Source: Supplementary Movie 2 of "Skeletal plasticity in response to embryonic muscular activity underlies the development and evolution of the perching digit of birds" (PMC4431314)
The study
The authors follow the first toe (hallux) and its metatarsal in chicken and quail embryos, using skeletal staining, antibody labelling of cartilage, muscle and tendon, and a drug that paralyses embryos.

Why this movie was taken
It appears to record the spontaneous behaviour of the developing foot in living embryos inside the egg. The view is ordinary colour light, with no fluorescent marker or stain apparent. It seems to be a single panel of successive clips with printed stage and age, from HH29 (6 days) to HH36 (10 days); HH is the Hamburger-Hamilton stage. These ages suggest chicken, but the species is not stated for the movie. No drug treatment is indicated. Playback speed, frame interval and scale are not given, and many frames are repeats.

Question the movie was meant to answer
At each labelled stage, do the foot and its digits move, and if so, which parts move and how?

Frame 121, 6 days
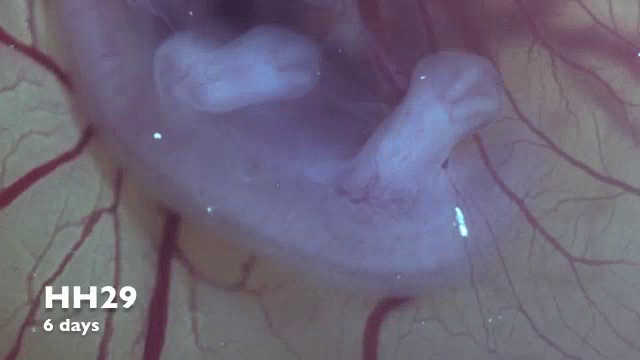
The chick embryo (the opening title names Gallus gallus and early hindlimb movements) is building a leg whose skeleton is still cartilage and so can be shaped by the forces acting on it. In bird limbs generally, mesenchyme condenses into cartilaginous digit rays, migrating muscle precursors form the muscles, tendons link the two, and spinal motor axons grow in. Motility in chick embryos starts at about 3 days and comes in episodes generated by the spinal cord without needing sensory input (PMC2700958). The movie asks when such activity reaches the foot and which joints and toes it moves. This bears on the hallux, because pull from its muscles could help twist its soft metatarsal, an idea the study's paralysis experiments can test.

At HH29 the wing, nearer the head, already bends at the presumptive elbow, while the leg, nearer the tail, ends in a broad foot paddle. Faint rays diverge within the paddle, probably condensing digits, but tissue still joins them, so no toe is free to move independently. The hallux cannot be identified with confidence. Fine vessels at the leg's base and large blood-filled vessels outside the body fit a well-perfused embryo. Muscle and nerve are not visible here, and one frame cannot show whether the leg moves. Any motion at this stage would probably come from the proximal joints, swinging the paddle as a unit.

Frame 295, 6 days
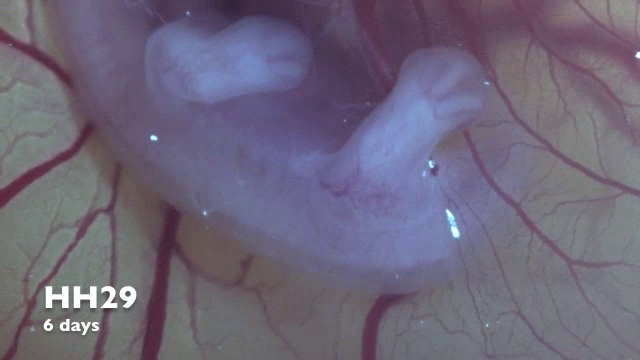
The embryo is moving, and its foot goes along as a passenger through two full rounds of the same motion. After a small headward shift, the tail-end trunk and leg drop tailward by more than half the width of the foot paddle, swing back up past their starting point, and return near it. They then drop again, faster than the first time, swing up once more and fall most of the way back. The leg base travels almost as far as the foot, while the leg turns through only about 20 degrees and the extraembryonic vessels nearly hold still. The wing shifts about a third as far. Trunk bending or rolling therefore carries most of the leg's travel, with some hip rotation possible, rather than simple drift of the whole embryo.

Within the foot, the rays keep their spacing and the paddle keeps its outline, with no clear ankle or toe bending. That supports the earlier expectation of a foot carried as a unit. In chick embryos generally, spontaneous spinal bursts drive trunk muscles before independent limb movement is well developed, so trunk contraction is a plausible source. Rhythmic contraction of the amnion, which can rock an embryo passively, is the main alternative; these frames cannot separate the two.

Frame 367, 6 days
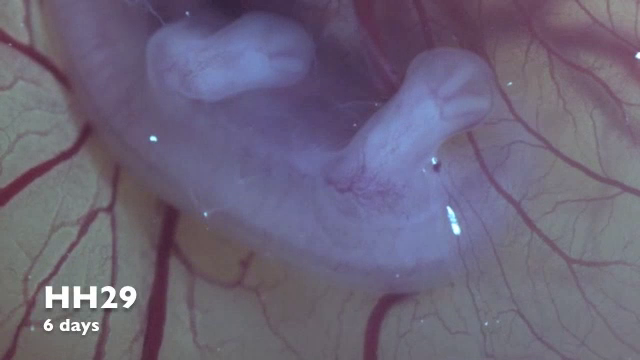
The embryo makes two unequal dips, each followed by a return, so the movement is intermittent rather than a steady drift. In the small early one the foot, leg base and wing all sink together by similar amounts, so the whole body shifts. The larger, later one is different: the foot swings tailward, away from the wing, and the shank hides the small dark spot beside its tailward edge, while the wing moves nearly as far the opposite way, headward. The leg base moves only about a quarter to a third as far.

The body therefore pivots between its two limbs. The skin at the leg's base and the nearby back edge rotate by at least as much as the foot does, so bending or rolling of the trunk explains this swing without needing the hip, although hip rotation may add. A purely passive shift of the whole embryo would not readily send the two limbs in opposite directions, but amnion-driven rocking could still contribute.

The foot remains a passenger: its rays hold their fan shape and no ankle or toe flexion is evident. Webbing tissue still joins the rays, and muscle control of the toes is probably immature, though neither muscle nor nerve activity is visible.

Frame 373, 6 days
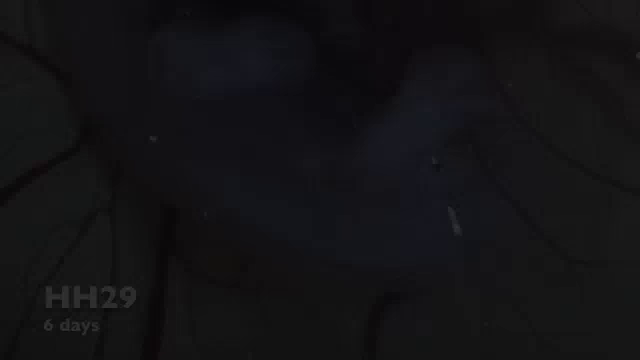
The embryo shows no further movement before the HH29 clip fades out. In the last clear views the leg holds the same angle to the trunk, the rays keep their fan and the wing stays put. In the dimmed frame the limbs can still be placed roughly where they were, but toe detail is lost. The darkening is an editing fade, so it says nothing about circulation or health.

A brief pause fits intermittent activity, since spinal bursts in chick embryos are generally separated by quiet periods. It is too short to measure a rhythm, however, and a lull in amnion contraction would look the same. For this stage, then, the movie shows a leg carried and swung from its base, with no visible ankle or toe bending. Any muscle pull on the hallux metatarsal remains untested here, because small contractions that do not bend the paddle would go unseen.

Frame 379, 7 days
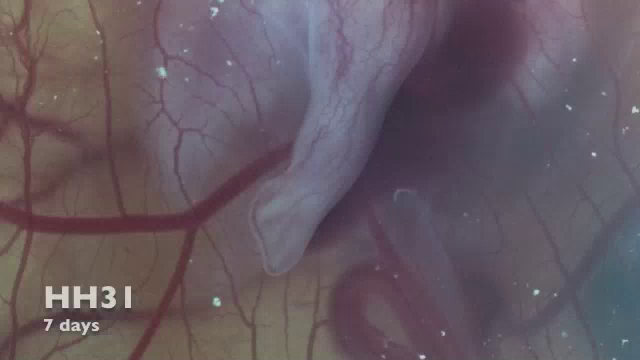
The embryo, a day older and perhaps a different individual, has elaborated its leg: a long shank now leads into a distinct foot, with a slight bend where the ankle should form. Faint ridges run toward the foot's margin, probably cartilaginous digit rays, but a continuous translucent rim still encloses them, so the toes remain joined. In chick feet generally, cell death begins to thin the interdigital tissue at about this stage; no separation is evident here. The hallux cannot be picked out in this oblique view.

A fine vessel network covers the shank, consistent with the blood supply a growing limb needs, though closer framing may explain why it shows better than at HH29.

The leg keeps its position and ankle angle as the clip fades in, so no movement is yet shown. The resting bend reveals where the leg could flex, not that muscle is flexing it. Independent ankle motion would mark a change from the passively carried foot at HH29.

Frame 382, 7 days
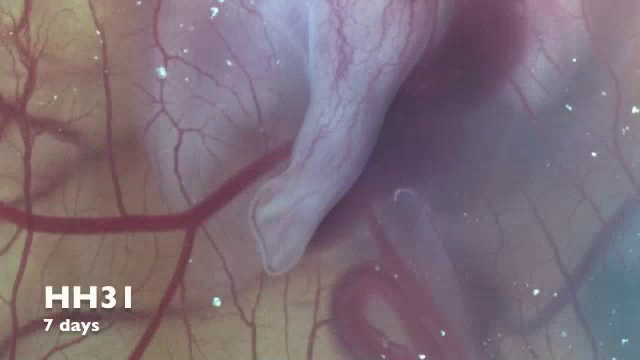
The embryo stays at rest as the clip reaches full brightness. The shank keeps its angle, the slight bend at the future ankle is unchanged, and the foot's rim holds its outline against the neighbouring extraembryonic vessels. The added brightness is the end of the editing fade, so the sharper vessels on the shank do not mean that blood flow has increased.

This stillness does not show that the leg is incapable of moving. Spontaneous activity in chick embryos generally comes in bursts separated by quiet periods, and this could be one of them. It does show that neither trunk nor amnion contractions are visibly displacing the leg at this moment, which gives a steady baseline. Against it, a change in the angle between shank and foot would point to local ankle motion, whereas a swing with that angle preserved would again mean a foot carried from the hip or trunk.

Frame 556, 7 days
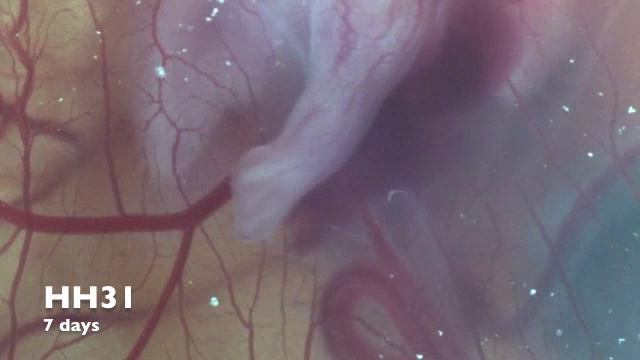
The embryo breaks its rest with a bout of leg movement that now includes rotation. The leg barely moves at first, then the foot turns partly edge-on and swings out across the large extraembryonic vessel. It next turns broad-face toward us so the rays fan out, narrows again, and ends with the shank tilted further and the foot raised. The larger extraembryonic vessels shift far less, so this is mainly the embryo's own displacement.

When the foot broadens, the fine vessels on the shank slide toward one edge. The shank is therefore rolling with the foot, and most of the apparent toe spreading is probably a change of view. Hip rotation, trunk rolling or both could produce this; the pale body part beside the leg also shifts, so the trunk probably contributes.

The ankle bend looks sharper at the end, but rotation and softened focus could mimic flexion. Continuous tissue still joins the rays, and no toe moves alone. Spinal bursts remain a plausible driver, with amnion contraction possibly adding.

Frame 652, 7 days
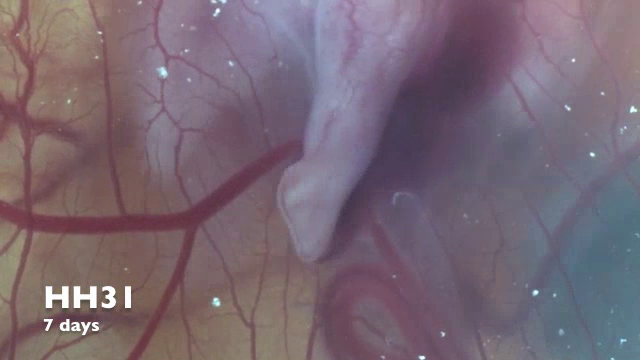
The embryo continues its bout of leg movement, swinging and rolling the limb back and forth in unequal strokes. The foot first rises a little further, then lowers and turns its broad face toward us, and holds that pose for a while. In a fast, blurred stroke the shank then steepens and carries the narrowed foot away from the large extraembryonic vessel, uncovering a stretch of it. The leg tilts part of the way back, steepens a second time, and settles slightly, still steeper than it began. These reversals are consistent with shifting muscle drive at the hip or trunk, though no muscle activity is visible.

The raised posture that ended the last bout was therefore transient. The ankle bend now looks shallower, but the foot's roll prevents a secure reading of ankle extension. The toe rays fan and narrow together within one continuous rim, so no independent toe movement is evident. The main vessel branches stay nearly fixed, yet deeper tissue beside the embryo changes appearance during the bout, so amnion contraction or fluid displacement could still contribute.

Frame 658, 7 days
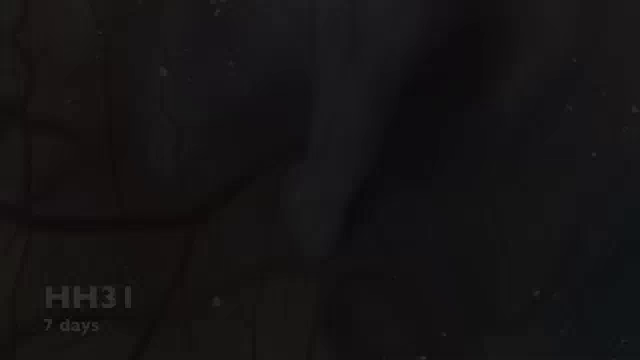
The embryo makes no further clear movement before the HH31 clip fades out. In the last well-lit view the shank keeps the steep angle reached at the end of the bout, the foot stays narrowed within its continuous rim, and the neighbouring vessels hold their places. The dimmed frame still places the leg there but loses toe detail, and its darkening is an editing fade rather than a circulatory change.

The leg therefore holds its new posture briefly instead of returning to its starting angle. Sustained muscle tone could do this, but so could a relaxed limb resting where the last stroke left it, and the clip ends too soon to tell.

For HH31, the movie shows larger swings with axial rolling of the whole leg, probably from hip and trunk. Ankle motion remains possible but unproven, and no toe moves alone, so any pull on the hallux metatarsal is still unseen.

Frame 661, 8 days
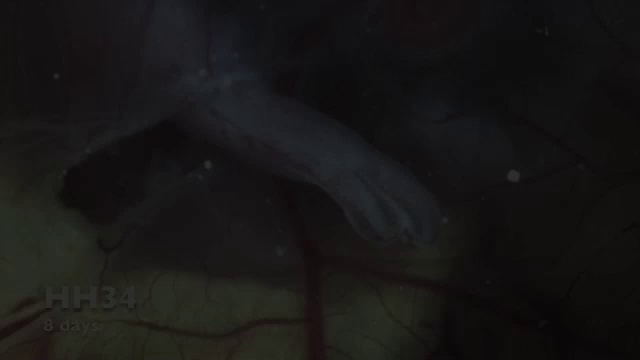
The embryo, a day older and possibly a different individual, has begun to carve its paddle into toes. Deep grooves now run between long digit ridges, and the foot's tip looks notched between at least two of them, where a continuous rim enclosed every ray at HH31. In chick feet generally, this comes from continued growth of the cartilage rays while interdigital cells die and the webbing regresses. Neither process is visible directly, and some tissue probably still joins the toe bases.

The toes lie close together and point the same way as the gently bent foot. This could be a resting posture, early flexor tone or simply the oblique view. The hallux still cannot be identified securely.

The new leg position reflects a change of clip, not a movement, and this dim opening frame shows no motion. The anatomical change matters mechanically: with less webbing, muscle pull could begin to bend toes separately, so movement between neighbouring toes is now the sign to look for.

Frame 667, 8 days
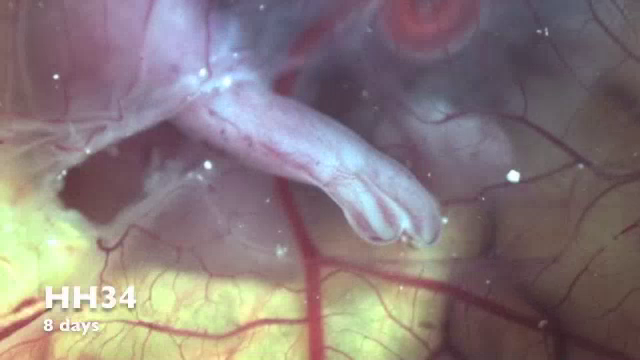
The embryo is at rest as the HH34 clip reaches full brightness. The leg keeps its slope, its gentle ankle bend and its toe spacing, and the neighbouring vessels hold their places, so neither muscle activity nor amnion contraction is visibly displacing it. The apparent gain in vessel contrast is only the end of the fade-in. This pause is too short to show whether the toes can move by themselves.

The clearer view refines the earlier reading of the webbing. Two neighbouring ridges still seem to share a thin, rounded margin at their tips, while a notch cuts in beside the next toe. Separation therefore looks uneven, probably because interdigital tissue is regressing further in some places than others, though the oblique view could exaggerate this. Toes still joined at the tip would tend to bend together, so any independent motion would be easiest to detect across the notch. The hallux remains unidentified, perhaps hidden behind the foot.

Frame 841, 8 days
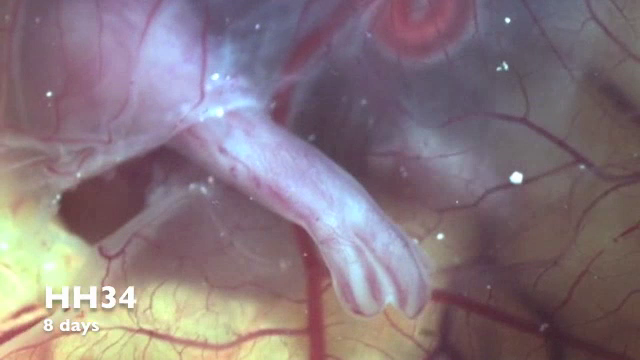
The embryo ends its rest with a vigorous bout in which the leg sweeps a wide arc more than once. After a slight lift, the leg drops to a steep slope, pauses there, then rises in uneven steps until the shank is nearly level. A fast, blurred downstroke follows, and a second one ends about as steeply as the first drop, across the large extraembryonic vessel. Those vessels stay nearly in place while the leg pivots near its base, so the hip is probably the main joint. Small shifts of the adjoining trunk, and of a pale body part deeper behind the leg, suggest activity beyond this limb, probably from spinal bursts recruiting several muscle groups.

The foot narrows when raised and shows more of its ridges when lowered, so the leg also rolls. As it rolls on the rise, a short, pale digit-like lobe comes into view under the ankle and moves in step with the foot, so it belongs to this foot and may be the hallux, previously hidden behind it. The ankle looks more bent at the end, and local flexion is plausible, but roll could exaggerate it. The long toes keep their order and move together; the notch does not clearly open or close, so partial separation has not yet produced demonstrable independent toe motion.

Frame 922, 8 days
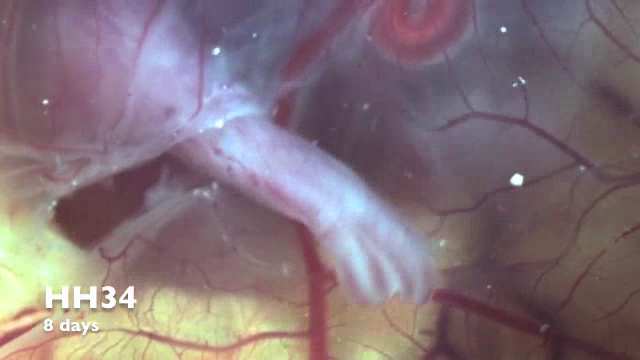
The embryo continues its bout with repeated lift-and-lower strokes, and the limb rolls strongly as it moves. From its steep pose the leg rises until the shank is nearly level and the foot edge-on. It then drops, partly lifts again, and lowers toward its starting slope. The vessel along the shank slides from its lower edge to mid-shank at the peak, then back, so the whole limb is rotating. The leg base and flank rise too, while the main extraembryonic vessels shift little; hip and trunk muscles probably act together, with amnion contraction a possible addition.

At the peak, the short lobe under the ankle shows again, now beside a longer, deeper toe. It springs from the foot near the ankle, sits apart from the long toes and stays with the foot throughout, so it is probably the hallux rather than part of the opposite leg. It is hidden again as the leg rolls back, and its own movement cannot be judged.

The ankle bend ends shallower than it began, which hints at extension. The long toes finish more fanned, with three tips visible. Spreading at the toe bases is now plausible, but roll and motion blur could mimic it, and no toe clearly moves alone.

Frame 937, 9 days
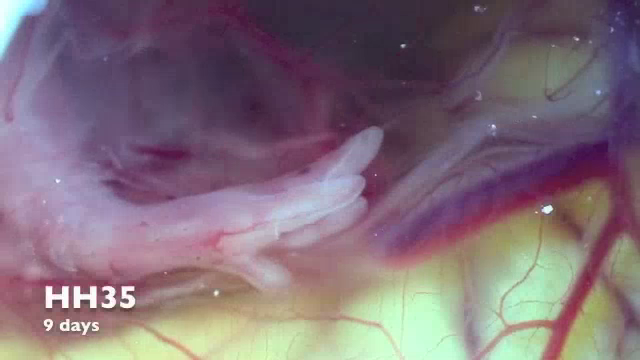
The embryo, a day older and possibly a different individual, now has largely separate toes, and its probable hallux stands in plain view instead of appearing only when the foot rolls. Before the HH34 clip faded, the foot made at most a slight settling movement, with no toe clearly acting alone.

At HH35, three long toes extend beyond the foot with distinct rounded tips, while a shorter digit branches off nearer the ankle and diverges from them. Four toes with one short and set apart fit the chick foot plan, making this digit the likely hallux. It angles away from the others but still points partly toward the toe tips; viewing angle prevents judging how far its metatarsal has twisted. Continued toe growth and webbing regression probably freed these digits, though some tissue may persist at their bases.

The leg and toe spacing hold steady as the clip brightens, so no movement is shown yet. Separate toes now make independent motion easier to detect, particularly between the probable hallux and its neighbours.

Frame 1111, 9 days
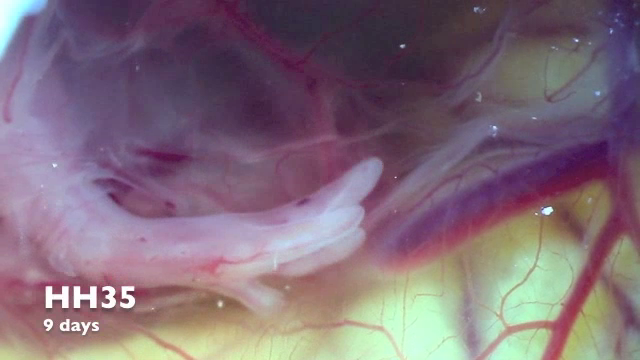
The foot makes a two-step lift, holds it, and returns, now with the first hint that its toes move relative to one another. It dips slightly, rises, pauses, rises again to a steep peak where it stays for a sustained spell, then drops in one fast stroke past its starting height. The large extraembryonic vessel shifts little. The proximal bend tightens on the way up and opens on return, so local joint flexion and extension probably add to movement from the hip or trunk. Only one straight segment lies between this bend and the base of the probable hallux, so it is probably the ankle. The held peak suggests maintained muscle tone rather than a brief twitch, though passive support cannot be excluded.

Near the peak, the two upper long toes overlap while a gap opens between them and the third. The gap has largely closed by the end of the hold, while the foot is still steep and just before it drops. Unequal pull by toe muscles could do this, but the foot also narrows and broadens, so roll could contribute. The probable hallux swings with the foot and is carried rather than clearly flexed, though twist or muscle tension in its metatarsal would be hard to see.

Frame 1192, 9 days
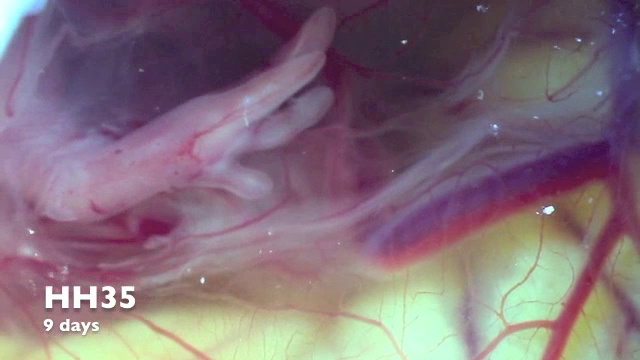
The leg continues its bout with unequal strokes, and its toes open and close like a fan out of step with the foot's height. The foot rises, sinks in stages until nearly level, then blurs in a fast upstroke to a steep tilt and begins to ease down. The large extraembryonic vessel hardly moves. The proximal bend tightens and is itself carried upward at the end, so local flexion, probably at the ankle, adds to hip or trunk motion.

The gap beside the third long toe stays narrow on the first lift, opens abruptly as the foot starts to level, and closes as it sinks further. It opens again after only a slight rise from the level pose, before the fast upstroke, and remains open at the steep tilt. Lifting alone therefore does not set the spread. Each opening coincides with a dark spot on the foot's upper edge turning out of view, however, so roll of the foot explains much of the fanning; toe muscles acting at the same moments could add to it.

The probable hallux diverges less from the foot in the level, closed pose than in the open ones, which slightly weakens my earlier reading that it is simply carried. Its own muscles may be pulling it, but roll prevents a firm claim, and metatarsal twist remains unseen.

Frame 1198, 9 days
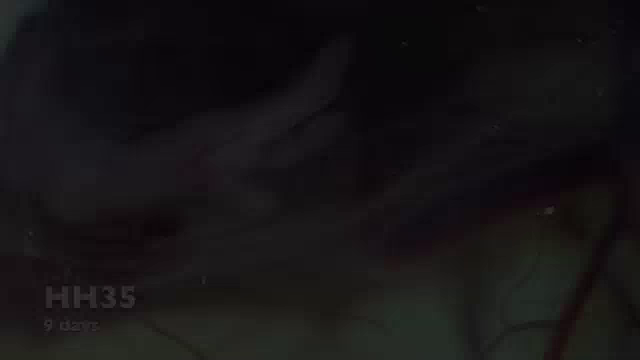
The embryo begins to lower its foot from the steep peak of the last stroke, and the HH35 clip fades out before that return is complete. The long toes and the probable hallux sink together while the large extraembryonic vessel stays in place, so the leg is still moving on its own base. Relaxing lifting muscles or active pull by their antagonists could produce this descent.

The gap above the third long toe stays open as the foot starts down, so spreading need not vanish at once when lifting stops. The hallux tip turns downward by about as much as the foot does, which fits being carried and gives no new support for its own muscles pulling it. The fade hides finer detail.

For HH35, the movie shows separate toes, probable joint flexion and repeated fanning that is plausibly muscle-driven. Independent hallux motion and metatarsal twist remain unproven.

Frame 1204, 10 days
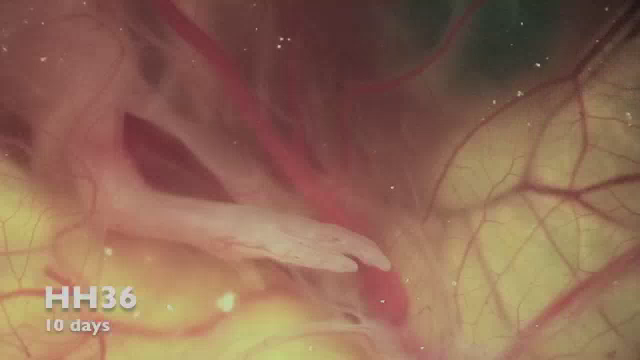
The embryo, a day older and possibly a different individual, now has a slender, elongated foot, which it holds still as the HH36 clip brightens. The leg turns through nearly a right angle at a proximal joint, probably the ankle, before running into the foot. Toe tips and the surrounding vessels stay in place, so neither muscle activity nor amnion contraction is visibly moving the limb.

At least two long toes lie close together, with a clear notch between their rounded, slightly down-curved tips. That curve could reflect resting flexor tone, joint shape or the oblique view. Continued growth of the cartilage rods probably lengthened the foot, though unknown scale prevents comparing its size with HH35.

A small pale projection beneath the foot might be the hallux, but it could equally be a deeper toe, the opposite foot or membrane, so the HH35 identification cannot be carried over. With the long toes closed at rest, any spreading at the notch should be easy to detect.

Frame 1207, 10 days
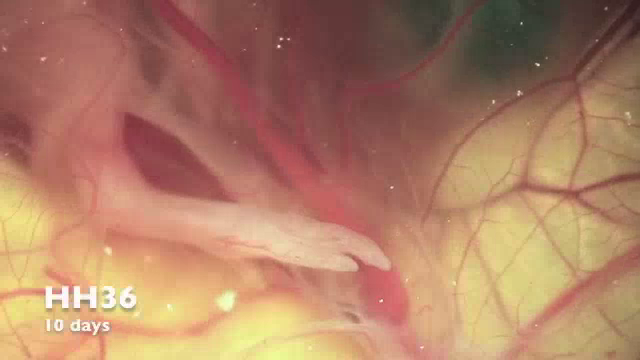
The embryo keeps its foot at rest as the HH36 clip reaches full brightness. The right-angled proximal bend, the line of the foot and the notch between the two toe tips are all unchanged, and the surface vessels over the yolk hold their places. Deeper tissue is equally still: the dark hollow above the bend and the large vessel passing behind the foot stay where they were, and their brief softening is only image quality at the end of the fade-in. Neither limb muscles, trunk nor amnion contraction is visibly displacing the embryo.

The toe tips keep their slight downward curve throughout, which fits either steady flexor tone or passive joint shape. A quiet interval between spinal bursts is a plausible reason for the pause, though it is too short to judge how active the foot is at this stage.

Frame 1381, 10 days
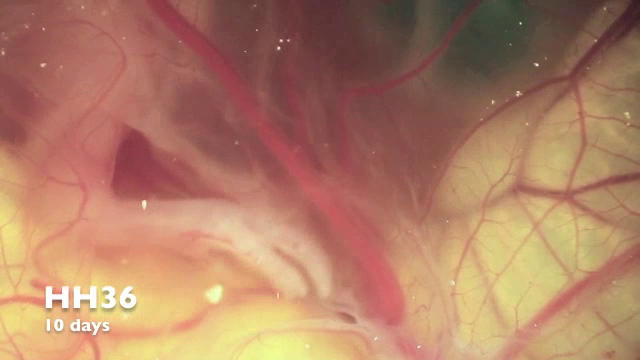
The embryo breaks its rest with repeated foot strokes, and the clearest local joint motion so far. The foot lifts, lowers, lifts again, sweeps quickly to a steep slope, then partly recovers. The right-angled bend closes on each lift and opens on each descent while its corner and the surface vessels shift far less, so flexors and extensors there, probably at the ankle, are likely alternating.

The toes change shape too: they straighten on the first descent, tips slightly raised, curve down on the second lift, and finish bent strongly near their bases with long gaps between them. Roll exposes more of those gaps but hardly explains the alternating curvature, so toe flexors and extensors are probably acting.

The lifts expose a short, round-tipped digit beneath the foot, so the hallux I could not identify at this stage is now probably in view. It points more steeply away on the first descent, suggesting some motion of its own, though roll remains possible and metatarsal twist is unseen.

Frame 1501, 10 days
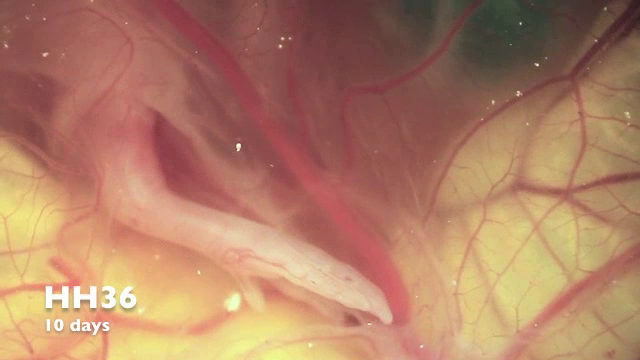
The embryo carries on its bout, first working its toes and then the probable ankle. The toes lose their strong bend while the foot rises slightly and the ankle stays closed; only afterwards does the near-level foot drop fast as the right-angled bend opens. Toe extension therefore precedes ankle extension here, which suggests that the two can be driven separately, though roll may alter how bent the toes look.

After a partial lift and a second drop, the upper of the two nearest long toes rises and arches while its neighbour stays almost straight and shifts much less, so the gap between their tips widens. This is the best evidence yet for relative toe movement, since roll alone would hardly shift one toe so selectively; unequal pull by their muscles is likely. Both toes then rise together and their tips draw closer. A sudden, blurred downstroke follows, carrying the foot to its steepest slope of the interval with the ankle widely open, and the foot recovers with its toes together.

The probable hallux shows beneath the foot early on and again near the end, when it points away from the narrowed foot. Roll may have uncovered it, so neither active hallux motion nor metatarsal twist can be claimed.

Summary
The chick foot (the title card names Gallus gallus) develops from a paddle of cartilage rays into jointed toes, while its movement changes from being carried to probably acting at its own joints. At 6 days (HH29), bending or rolling of the trunk repeatedly swings a webbed paddle, and the leg base travels almost as far as the foot. At 7 days (HH31), the leg swings through larger angles and rolls about its long axis, but a continuous rim still joins the toes. At 8 days (HH34), grooves and a notch divide the toes, the leg sweeps widely with possible ankle bending, and a probable hallux shows when the foot rolls. At 9 days (HH35), the toes are largely separate and their gaps open and close as the foot lifts and rolls. At 10 days (HH36), the probable ankle opens and closes, and toe curvature changes.

Bouts and pauses fit what is known of chick embryos, in which motility is episodic and generated by the spinal cord, and leg movements at 9 days include alternating flexion and extension (PMC2700958). Tendons pull on cartilage, and movement can in turn influence the skeleton: in the study's companion movie, a control HH38 first metatarsal flares unevenly from a narrow waist, while the paralysed one tapers more evenly, though only one of each is shown. Here nerve and muscle activity are unseen, amnion contraction may contribute, and the clips may show different individuals.

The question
The movie answers it partly. The foot moves in all five clips. The HH29 frames show it carried mainly by the trunk, perhaps with some hip rotation, and the HH31 frames add rolling; neither shows clear toe bending. The mid-clip HH34 frames show wide swings and possible ankle motion, with no toe clearly independent. The HH35 lifts show probable ankle flexion; the accompanying fanning of the toes is partly or largely an effect of roll. The HH36 frames are strongest: the proximal bend changes angle, the toes bend and straighten, and one long toe rises while its neighbour moves much less. The probable hallux is visible in rolled poses at HH34, throughout much of HH35 and intermittently at HH36, but its independent motion is unproven and metatarsal twist is unseen. Frequency and speed cannot be measured, because the playback rate is unknown.

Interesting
1. Toe posture is not locked to foot or ankle posture. At HH35 the gap beside the third toe opens once as the foot levels off and again with only a slight rise, and closes while the foot is still raised. At HH36 the toes straighten with one ankle opening but before another. Toe and ankle muscles may be driven separately, or roll may disguise a fixed coupling. I am fairly sure of the timing, less of its cause, because the HH35 openings coincide with roll. Two-camera tracking with muscle recordings, then cutting individual tendons, would test it.

2. Motion becomes demonstrable from the trunk and leg base toward the toes. Muscle control may mature in that order, or webbing may simply hide early toe contractions. I am fairly sure of the visible trend and unsure of its cause. Calcium imaging or stimulation of toe muscles at HH29–HH34, with and without webbing, would separate these.

3. Toe separation looks uneven at HH34, with two ridges apparently sharing a tip margin beside a notch. Webbing may regress at different rates and so limit which toes move separately. My confidence is low because the view is oblique. Cell-death staining and three-dimensional imaging of each interdigit, in moving and paralysed embryos, would test it.

